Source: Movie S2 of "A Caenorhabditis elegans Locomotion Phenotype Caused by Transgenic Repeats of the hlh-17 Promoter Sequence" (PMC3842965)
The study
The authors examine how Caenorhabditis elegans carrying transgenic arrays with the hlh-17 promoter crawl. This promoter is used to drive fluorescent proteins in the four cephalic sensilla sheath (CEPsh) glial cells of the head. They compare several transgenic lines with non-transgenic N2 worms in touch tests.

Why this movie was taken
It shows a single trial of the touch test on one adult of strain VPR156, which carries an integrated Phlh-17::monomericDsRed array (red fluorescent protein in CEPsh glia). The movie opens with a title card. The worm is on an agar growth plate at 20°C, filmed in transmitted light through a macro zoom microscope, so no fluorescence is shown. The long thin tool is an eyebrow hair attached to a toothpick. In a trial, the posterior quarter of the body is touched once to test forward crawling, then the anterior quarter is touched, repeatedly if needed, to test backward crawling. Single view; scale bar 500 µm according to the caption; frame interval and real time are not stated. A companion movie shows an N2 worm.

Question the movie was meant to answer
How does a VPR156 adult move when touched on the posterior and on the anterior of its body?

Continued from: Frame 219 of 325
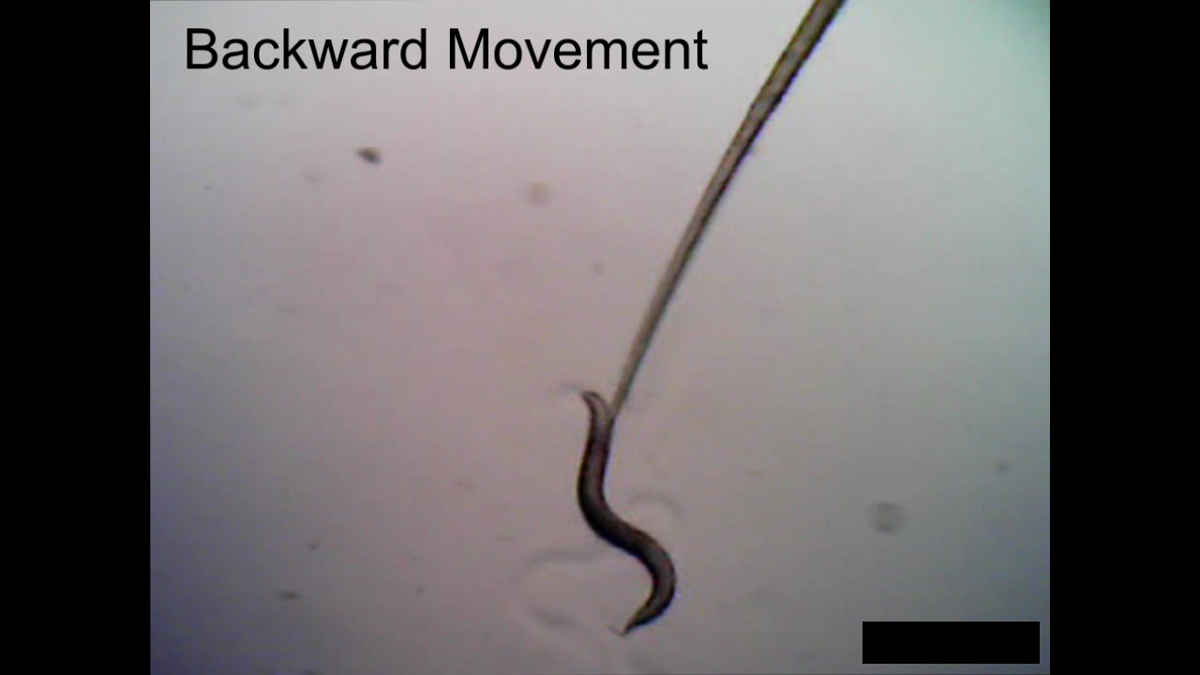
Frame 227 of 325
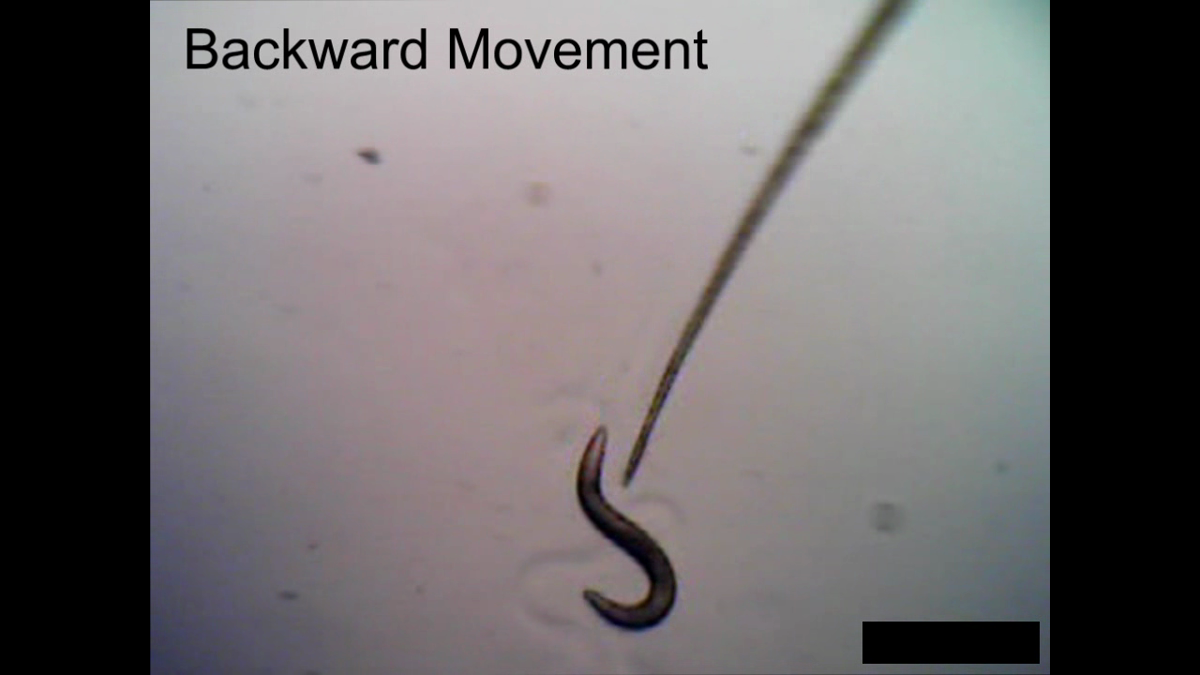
The worm keeps backing up in the same run, with its pace rising and then fading. Its tail travels about 0.15 mm around the posterior curve into a tight hook, while the nose withdraws about 0.1 mm and loses its terminal curl. The mid-body and posterior bends stay nearly fixed in the agar, so they are still passing toward the head along the body. The deepening hook shows the tail now leading, probably with posterior A-type motor neurons generating bends; in other work these neurons can drive backward waves themselves (PMC5780044).

The tail's retreat quickens as the hair lifts from the neck, so the worm is not simply being pushed. It continues at a similar or slower pace when the hair is sharp beside the head; a seeming stall there is only a repeated video frame. The head makes no new swing, which fits tyramine from RIM suppressing head oscillation during reversal, known from other work (PMC3614513).

Backing can therefore be evoked and kept up for a while: since it began, the tail has retreated about 0.35-0.4 mm, over a third of a body length. Yet the posterior body has only deepened one bend and has not begun the opposite one.

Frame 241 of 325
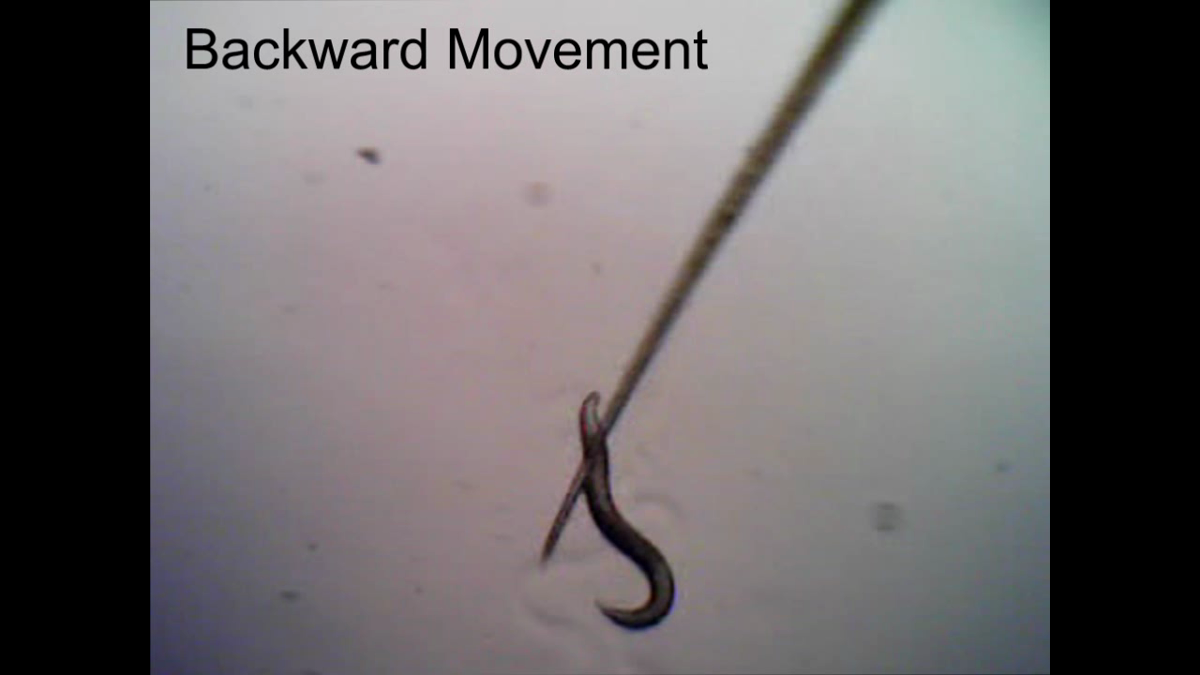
The worm stops reversing and returns to forward crawling, so this backing run ended after less than half a body length. Nose and tail first hold almost still. The nose then starts to advance while the hair is still lifted and blurred, and ends up about 0.1 mm ahead. The tail slips roughly 80 µm out of its hook, and the posterior bend stays nearly fixed in the agar, so bends again pass tailward. AVA drive has probably decayed, letting AVB and the B-type motor neurons take over.

The head tip also swings away from the hair and then partly back, its first side-to-side movement since backing began. This fits release from the RIM tyramine suppression proposed earlier. The worm resumes without a deep turn, as often follows short reversals in other work (PMC3614513).

The hair comes down across the mid-body and then the neck, with contact likely, yet no new reversal is visible. ALM/AVM may have adapted or the reversal circuit may be briefly less responsive, but weak force or too short a delay remains possible.

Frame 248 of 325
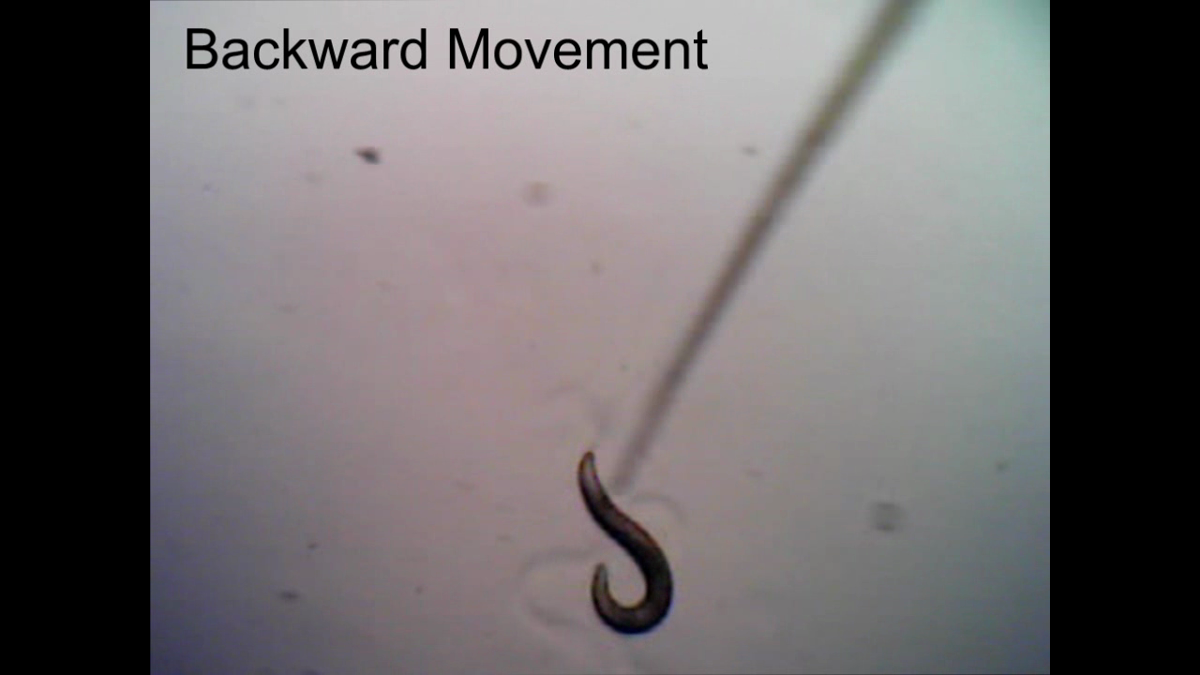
The worm reverses again, so its anterior touch pathway still responds after the first backing run. With the hair sharp across the neck, the nose barely moves at first. It then withdraws steadily by roughly 0.2 mm and leaves an empty groove ahead. The retreat continues as the hair lifts out of focus, so the worm is crawling actively rather than being pushed. This weakens the adaptation considered in the last note, since the response probably just lagged the touch.

The tail leads and curls into a tighter hook, turning inside its old groove instead of retracing it. The posterior body is therefore deepening a bend, probably through A-type motor neurons under AVA drive, and on the same side as the hook it made in the first reversal. The mid-body bends stay nearly fixed in the agar as the body slides back through them, so they pass headward along the worm. The head makes no clear side-to-side swings, again consistent with RIM tyramine suppression.

The pace is similar to the first run's, and covers only about a fifth of a body length so far, so its endurance remains open.

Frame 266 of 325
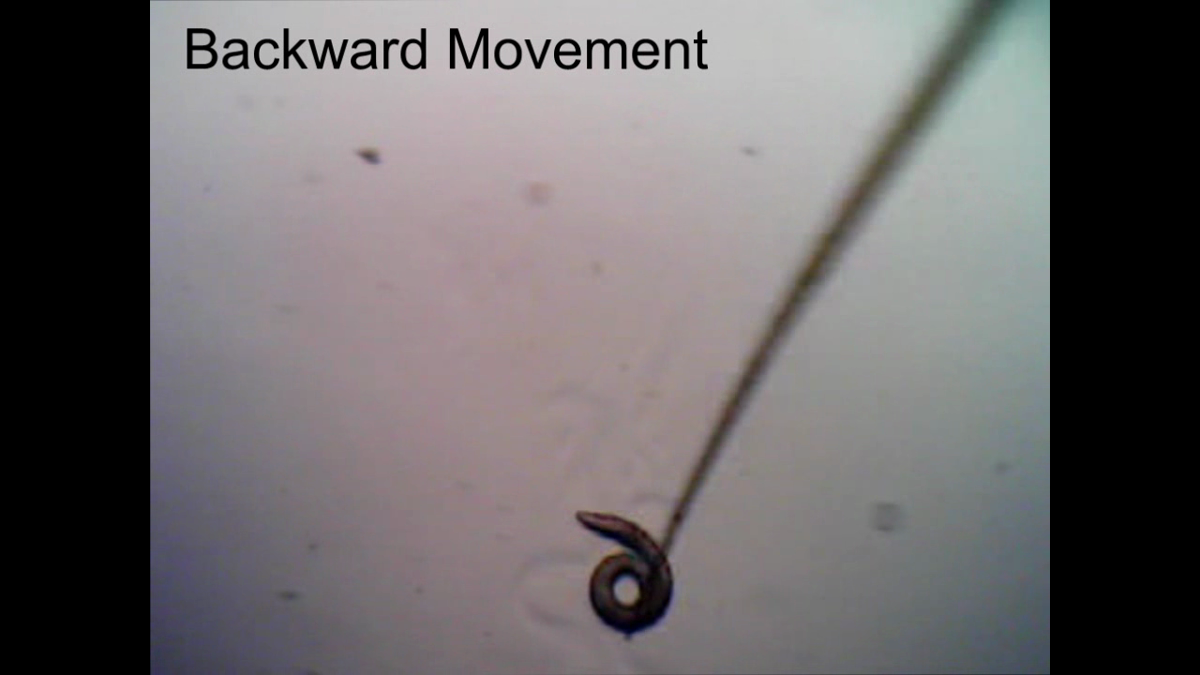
The worm's second reversal ends in a closed coil. The nose withdraws another 0.2 mm or so, while the tail keeps turning the same way and has met the worm's own body by frame 251. The coil tightens a little more and the worm then nearly stops. Almost the whole body now bends one way, and the earlier S-shape is lost, so the posterior never made the opposite bend needed to carry a wave headward. The companion film of a non-transgenic N2 worm differs here: its tail swings to both sides as it backs.

A-type motor neurons were probably driving muscle on one side without handing over to the other. Loss of D-type inhibition alone is less likely, because in other work slow dorsoventral alternation does not need it (PMC7986531). The side cannot be seen here, but a companion caption calls a milder form ventral, so the inner side is probably ventral. The coil closed while the hair lifted away, so pinning is unlikely, though contact with its own body may now block the tail.

The hair returns sharply across the coiled anterior and middle body, probably touching, without visible further backing. Touch can thus start reversal, but this run was not sustained. The loop at the start bent to the same side, so it may also have followed a reversal. One animal cannot tie this to the array.

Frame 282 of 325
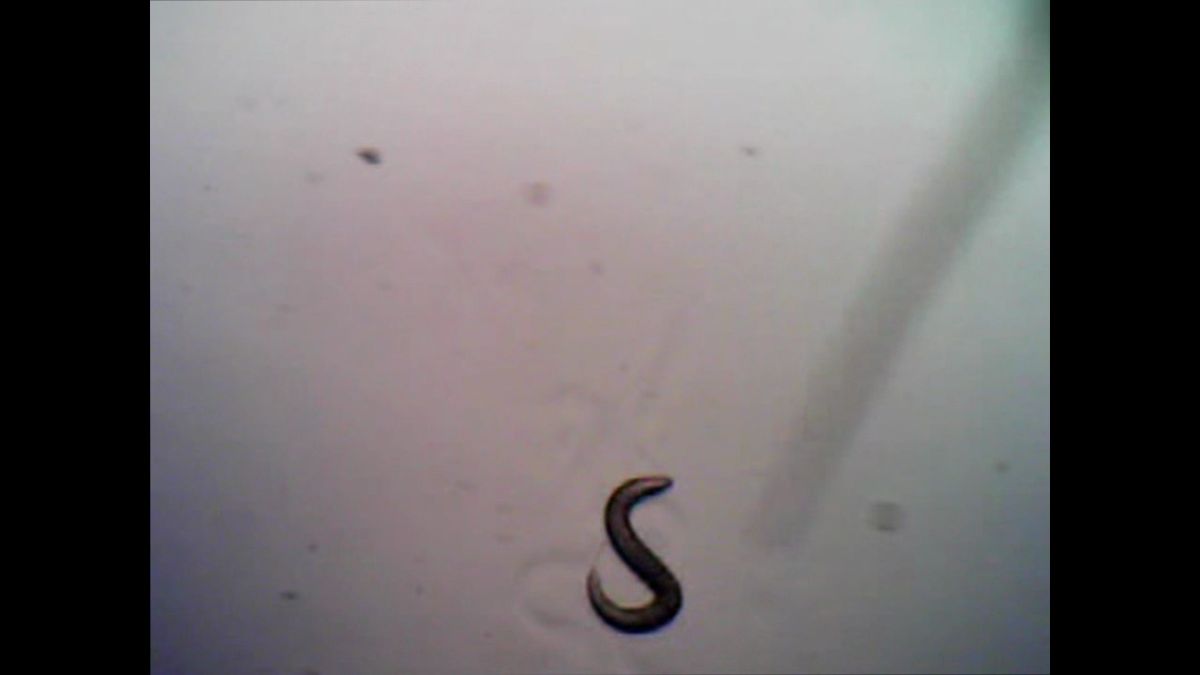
The worm leaves its coil by switching back to forward crawling. The head moves first: with the hair still sharp against the coil, it swings away from its side-pointing posture and straightens. Once the hair lifts, the head curls to the opposite side and advances, while the tail slides back out along the coil's own curve by about 0.2-0.3 mm. The deep bend stays nearly fixed in the agar, so it passes tailward along the body and an S-shape returns.

The body wall muscles were therefore neither locked nor trapped. The forward circuit, probably AVB and the B-type neurons, could relax the shortened side and restore alternation, so the failure appears specific to the reversal state, perhaps in A-type coordination. Returning head swings again fit RIM tyramine suppression ending. Because the hair lay against stacked body regions, PLM input may have helped, but reversal drive could simply have decayed.

This exit resembles the opening loop's, making a reversal coil there more plausible, though not proven.

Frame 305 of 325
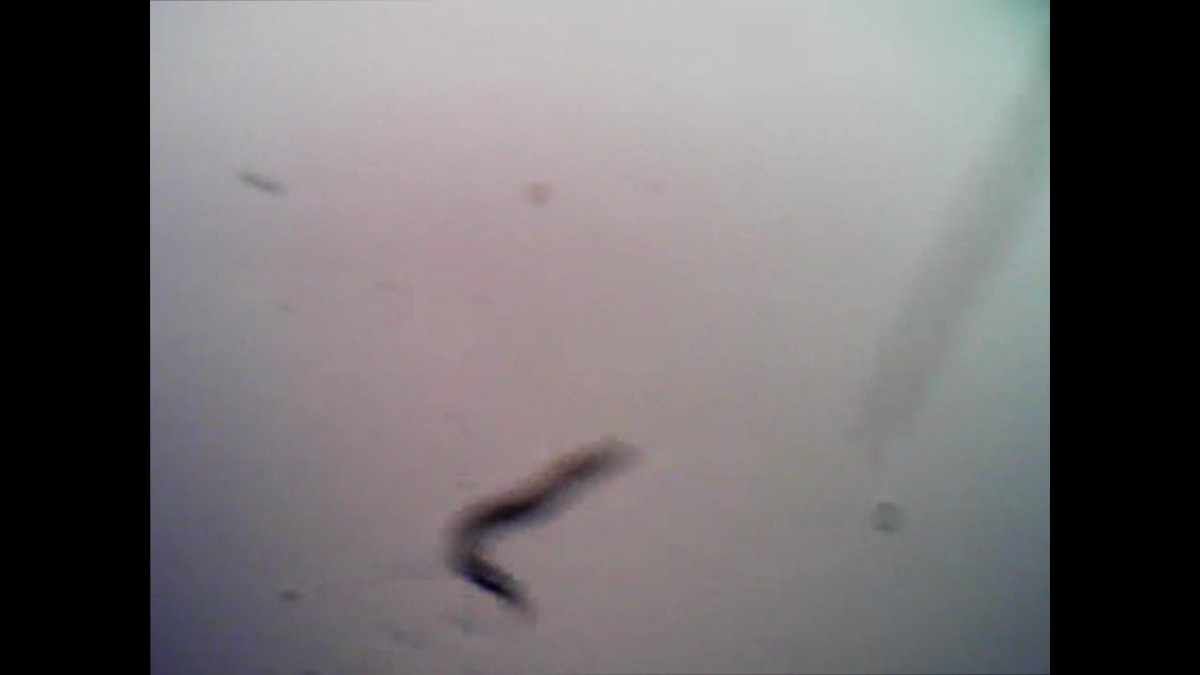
The worm keeps crawling forward with the hair lifted well clear, so the forward circuit now sustains itself without visible touch. Against the agar marks, the nose gains about 0.3 mm, while the tail slides a similar distance around its old hook and leaves the curve nearly straightened. The former neck bend stays almost in place and ends up around mid-body, so bends are passing tailward with little slip.

The head uncurls, swings to the opposite side, then curls back, completing roughly one oscillation. Head motor neurons and the B- and D-type neurons are thus probably alternating dorsal and ventral muscle normally again. This persistence weakens the idea that the worm needed continuing PLM input to stay in forward crawling after the coil, though a touch may still have started it.

The recovery also argues against muscle fatigue or general weakness, leaving the poor backing more specific to reversal. The worm's sudden sideways shift at the end is plate movement, since the agar debris shifts and smears with it, so that last step cannot be read as crawling or an escape response.

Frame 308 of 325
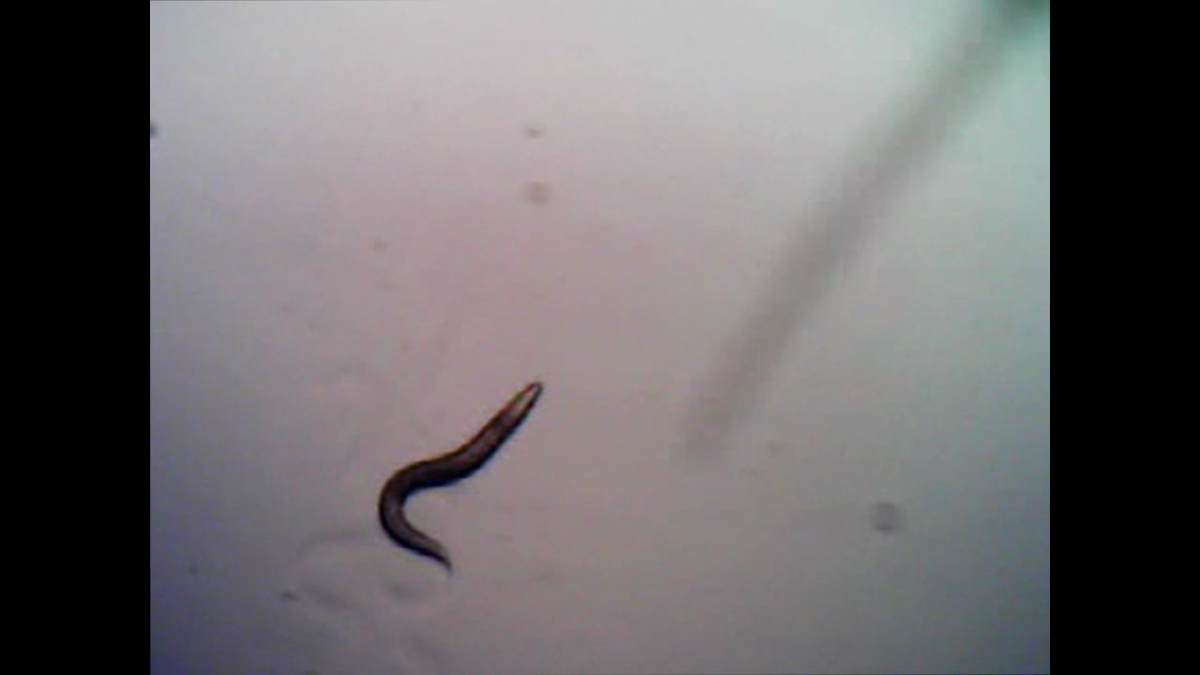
The worm stays in forward crawling while its next touch is being set up. Nearly all its displacement is plate movement. Against the nearby grooves, and less reliably while focus is changing, the nose gains only some tens of µm, while the deep posterior bend stays almost fixed and the tail barely draws in behind it. Over so few frames this is roughly its earlier pace, so there is no sign that the forward circuit is slowing.

The head tip flicks to the opposite side and then straightens. This is probably a small exploratory swing driven by head motor neurons such as RMD or SMD, with too little bending behind it to count as a new body wave. The head therefore remains free to swing, consistent with RIM tyramine suppression still being absent.

Sharper focus now shows a pale, blunt anterior ahead of the darker intestine and a fine tail, supporting the earlier head assignment. The hair approaches but is blurred and about half a millimetre from the nose, so the reversal pathway has not been visibly stimulated again.

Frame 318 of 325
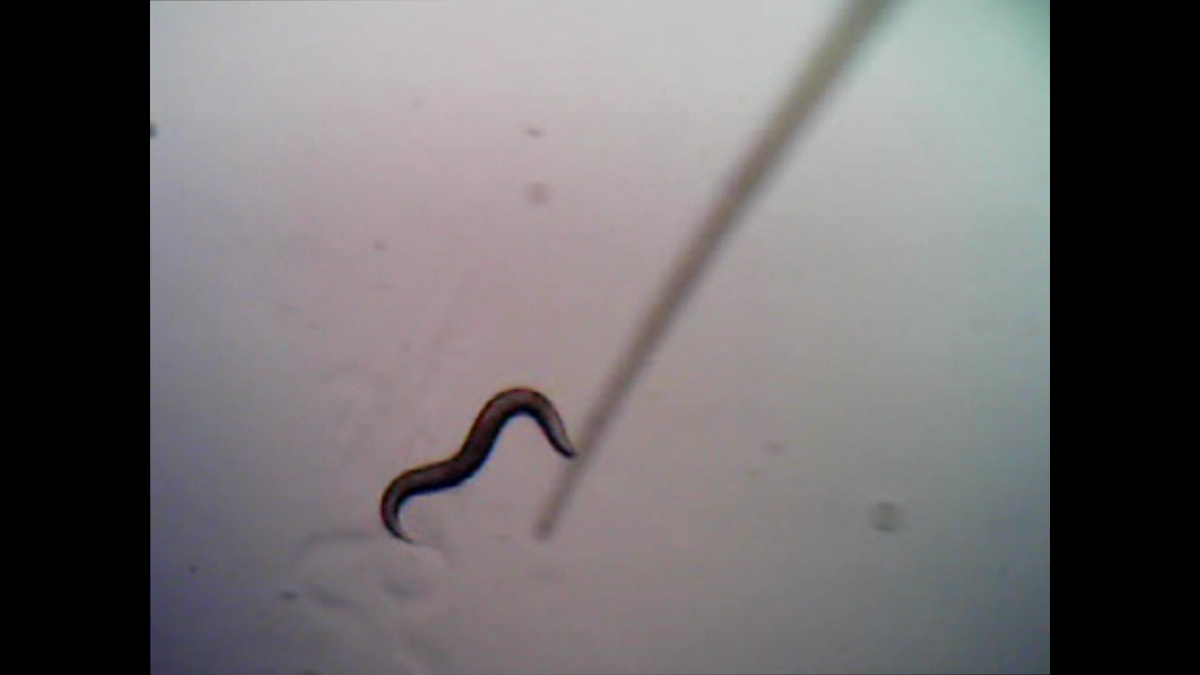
The worm continues steady forward crawling and brings its nose close to the hair. Its head curls to one side and the curl becomes a full bend behind the nose. Meanwhile the posterior bend stays nearly fixed in the agar and the tail slides about 0.15 mm around it. The plate is still, so this is real crawling, with B- and D-type motor neurons probably again passing alternating bends tailward.

The head starts to turn while the hair is still blurred and clear of it, so this is probably an ordinary half-cycle rather than avoidance. The hair then comes partly into focus in line with the nose tip, but it is still blurred beside a sharp worm, so it probably lies above the agar and contact is unproven. A touch there would act mainly outside the ALM/AVM pathway: in other work, nose touch works through ASH, FLP and OLQ, and through the CEP neurons, whose endings the CEPsh glia ensheath (PMC3145979). No withdrawal is visible, and without proven contact this cannot be called a missing reversal.

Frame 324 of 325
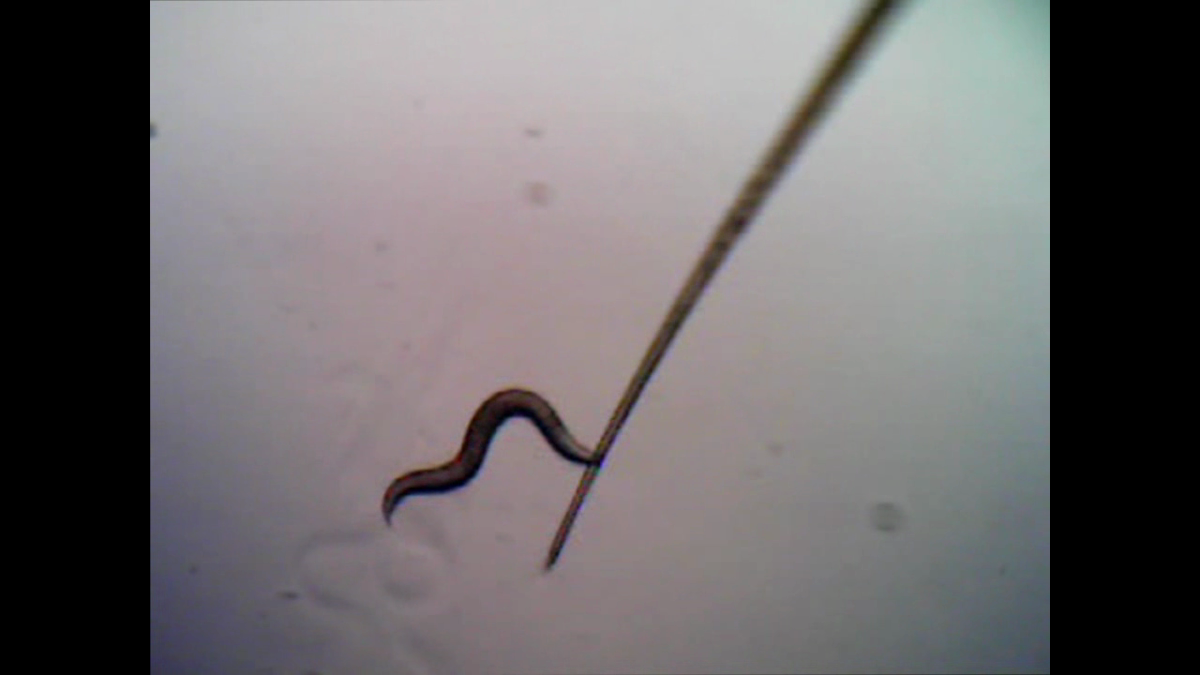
The worm is still crawling forward, and its nose meets the hair only at the end of this interval. Its nose gains roughly 80 µm and its tail draws about 0.1 mm out of the last curve, while the main anterior bend stays nearly fixed in the agar, so bends are still passing tailward. The head straightens and tips to the opposite side before the hair sharpens at the nose, so this is probably the next half-cycle rather than avoidance.

The hair is first blurred, then sharp but clear of the nose, and finally sharp against the nose tip. Contact is likely now, probably favouring ASH, FLP and OLQ over ALM/AVM, but too little time remains to judge a response.

Overall, this worm sustains forward crawling well. It reversed twice, first for a little under half a body length and then into a coil, so sensing and reversal initiation work. Existing bends passed headward each time; the weaker step was probably the posterior body switching to the opposite bend while backing. This single trial cannot assign that to the array or the CEPsh glia.

